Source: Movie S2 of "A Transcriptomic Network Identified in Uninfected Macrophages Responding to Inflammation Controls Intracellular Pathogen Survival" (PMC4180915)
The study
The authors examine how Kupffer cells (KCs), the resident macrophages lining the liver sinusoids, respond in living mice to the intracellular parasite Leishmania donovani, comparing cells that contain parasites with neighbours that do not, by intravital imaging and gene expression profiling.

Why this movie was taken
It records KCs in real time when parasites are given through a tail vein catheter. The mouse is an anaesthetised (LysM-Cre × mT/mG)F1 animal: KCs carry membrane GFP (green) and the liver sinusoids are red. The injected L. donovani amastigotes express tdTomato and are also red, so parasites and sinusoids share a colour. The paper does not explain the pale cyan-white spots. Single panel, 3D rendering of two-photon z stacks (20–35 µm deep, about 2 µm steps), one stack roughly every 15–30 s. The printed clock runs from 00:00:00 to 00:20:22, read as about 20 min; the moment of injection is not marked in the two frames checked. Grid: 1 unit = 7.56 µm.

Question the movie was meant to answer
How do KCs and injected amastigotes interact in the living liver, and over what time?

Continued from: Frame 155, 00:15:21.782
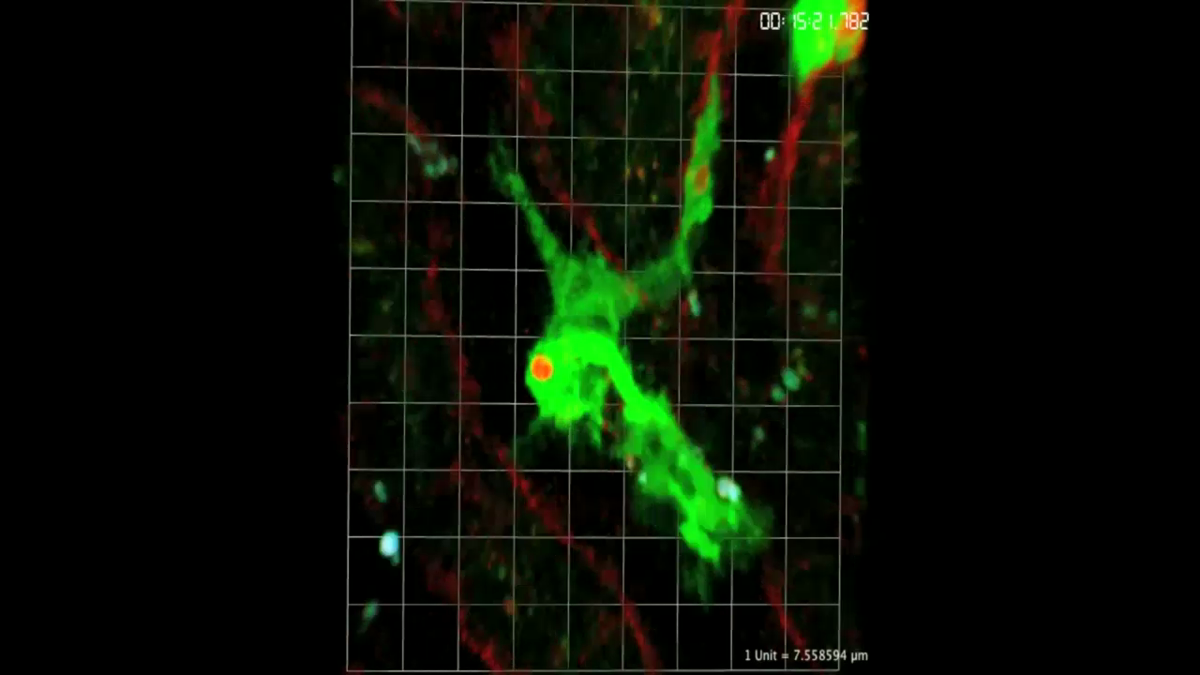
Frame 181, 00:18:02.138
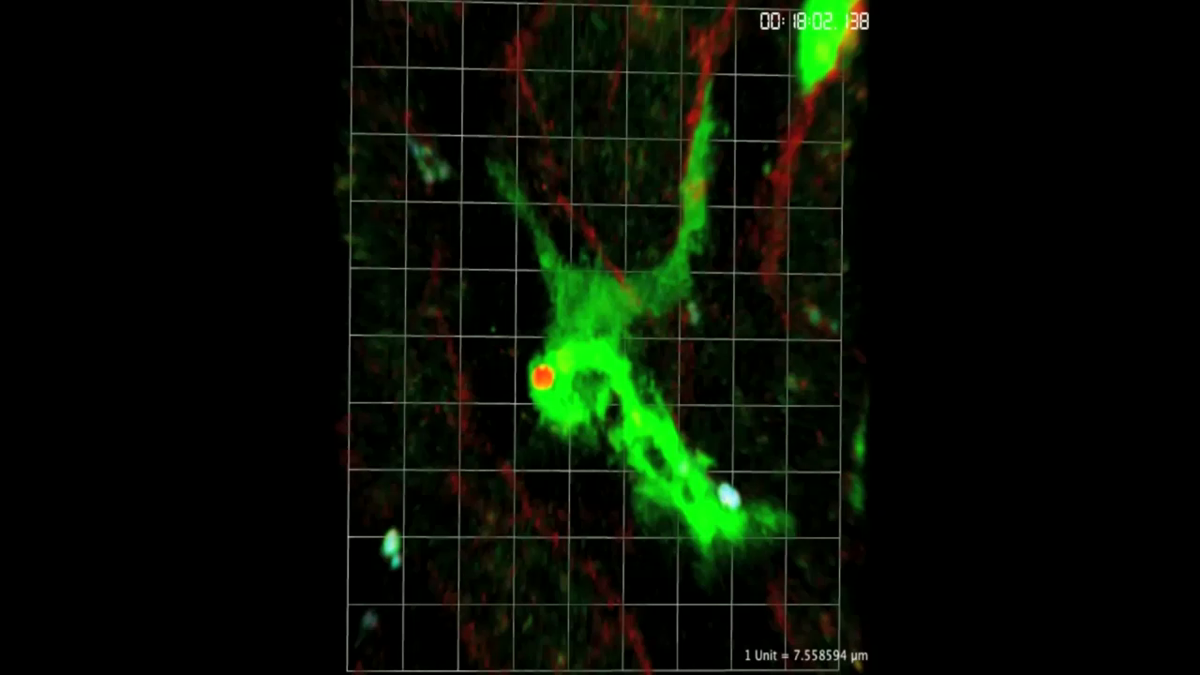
The Kupffer cell retains its candidate amastigote about eight minutes after contact, so the encounter has settled into stable holding, most likely in a phagosome. In other mice, Kupffer cells took up to 10 min to internalize captured nanosphere aggregates (PMC9525399). The tdTomato-positive body is still about 3.5 µm across, lodged in the same lobe, with a membrane-GFP rim now about 0.7 µm thick on its outer face. It looks small and exposed only at 16:42, then recovers by 17:02, so neither escape nor digestion is supported.

At that same moment the side arm reappears, reaching the opposite wall, while the far sheet shows two dense strands; 20 s later the arm is gone. Such coordinated, reversible changes suggest a depth shift, so my earlier inference that the arm had been drawn inward was probably too strong.

The dim tdTomato-like spot stays in the lobe beside the captured body, about 2 by 2.5 µm at 17:42–18:02. It was not there before capture, so it may be further cargo, though its weak signal leaves autofluorescence possible.

The second body stays distinct in the upper arm through 17:22, then blurs at 18:02, favouring retention. A GFP-positive object, probably a leukocyte, appears at the imaged edge only at 15:41. Ruffling continues along the far sheet, but parasite killing is not reported.

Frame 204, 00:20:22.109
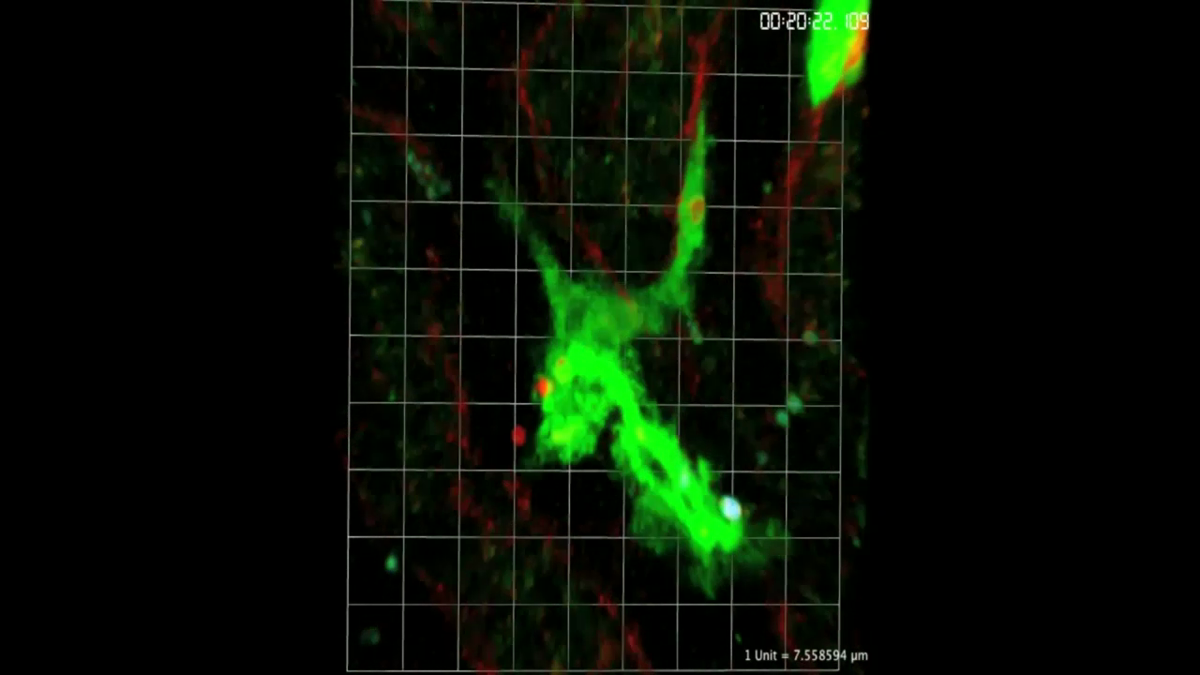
The Kupffer cell still carries its candidate amastigote nearly eleven minutes after contact. Through 19:22 the tdTomato-positive body keeps its size within a thin membrane-GFP rim. It looks smaller at 19:42, is full-sized and rimmed again at 20:02, and by 20:22 is small with little GFP outside it, as at 16:42. Such back-and-forth fits a phagosome near the surface seen at changing depth better than expulsion or digestion, although full enclosure cannot be confirmed in the last frames.

The weaker tdTomato-like spot stays in the same lobe, about 3–4 µm from the body. By 20:22 another tdTomato-positive body, under 2 µm across, lies 2–3 µm outside the cell. It is probably a newly arrived particle; release of part of the first cannot be excluded.

The upper arm's body sharpens from 19:02 and is ringed again by 20:22, strengthening the case that it too is retained. The arm joins a fainter sheet with a sharp border to the dense lower body, so whether one Kupffer cell or two overlapping ones hold these particles is open. Meanwhile the lower body loosens into a ragged fringe, so membrane activity continues around cargo. Parasite identity, phagosome closure and killing remain unshown.

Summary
Kupffer cells stay fixed in liver sinusoids and clear particles brought to them by blood. Here, GFP-positive Kupffer cell material, either one cell or two overlapping ones, kept its foothold for 20 minutes, its arms spread along several vessel branches, while its edges continually folded, spread and withdrew, probably through actin-driven ruffling. Round leukocytes stopped briefly nearby (0:40, 1:20, 2:20, 9:00–9:20), and one or more probably swept past in the flow at 2:40, without dislodging it. Pale bodies beside the cell kept fixed places from the start and also occur in the uninfected movie, so they are probably autofluorescent deposits, not parasites.

Candidate amastigotes, tdTomato-positive bodies about 3–4 µm across, first touched the cell at 8:20. Membrane GFP surrounded one beside the upper arm by 8:40; a body there blurred, reappeared and was ringed again at 20:22. Another reached the outer flank at 9:40. Membrane GFP cupped it at 10:00, with its outermost face still nearly bare, and lay on every visible side by 10:20. The cell held it to the end, nearly eleven minutes, most likely in a phagosome, though it looked more exposed at 16:42 and 20:22. A fainter tdTomato crescent (10:20–14:01), then a dim spot (from 14:41), lay in the same lobe; either may be further cargo. Surface remodelling continued throughout.

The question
The movie answers partly. It supports capture by a stationary Kupffer cell: the particle arrives by 9:40, an open cup of membrane meets it within 20 s, membrane surrounds it within about 40 s (10:20), and it is retained through 20:22. In other mice, Kupffer cell protrusions quickly caught nanosphere aggregates, with internalization lasting up to 10 minutes (PMC9525399). The upper-arm body (8:40, 11:00, 20:22) shows a second holding site, but the upper sheet is much fainter than the lower body and meets it at a sharp border, so it may belong to another Kupffer cell.

Parasite identity is inferred from size, tdTomato and sudden arrival, because host membranes share that label; no comparable bright, compact body occurs in the uninfected movie, which helps. Phagosome closure is unresolved, and the unmarked injection time prevents measuring the delay from injection to contact. The movie does not report killing, parasite survival or later Kupffer cell responses.

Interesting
1. A Kupffer cell may capture and keep cargo in a distant arm. The upper-arm body remained near where it was first seen, without visible transport to a cell body. Confidence is moderate for retention, because it intermittently blurred, and low for which cell owns the arm. Multicolour labelling of single Kupffer cells with a nuclear marker would settle ownership; parasites in a non-host colour with LAMP1 would test whether phagosomes mature locally.

2. The Kupffer cell remodels before any recognizable parasite contact, so ruffling is probably constant surveillance rather than a response to infection. Moving protrusions are also reported in healthy mice (PMC9525399). Confidence is good for ruffling itself, though depth shifts exaggerate it here. Finer z sampling and an actin reporter would help; local actin inhibition could test whether ruffling aids capture.

3. Round GFP-positive leukocytes repeatedly pause beyond the far end. The site might be adhesive, narrow or attractive through Kupffer cell signals. Round GFP-positive cells also linger among Kupffer cells in the uninfected movie, so parasites are not needed. The cause is a guess. Ly6G and monocyte labels, flow tracers and Kupffer cell depletion could distinguish these possibilities.

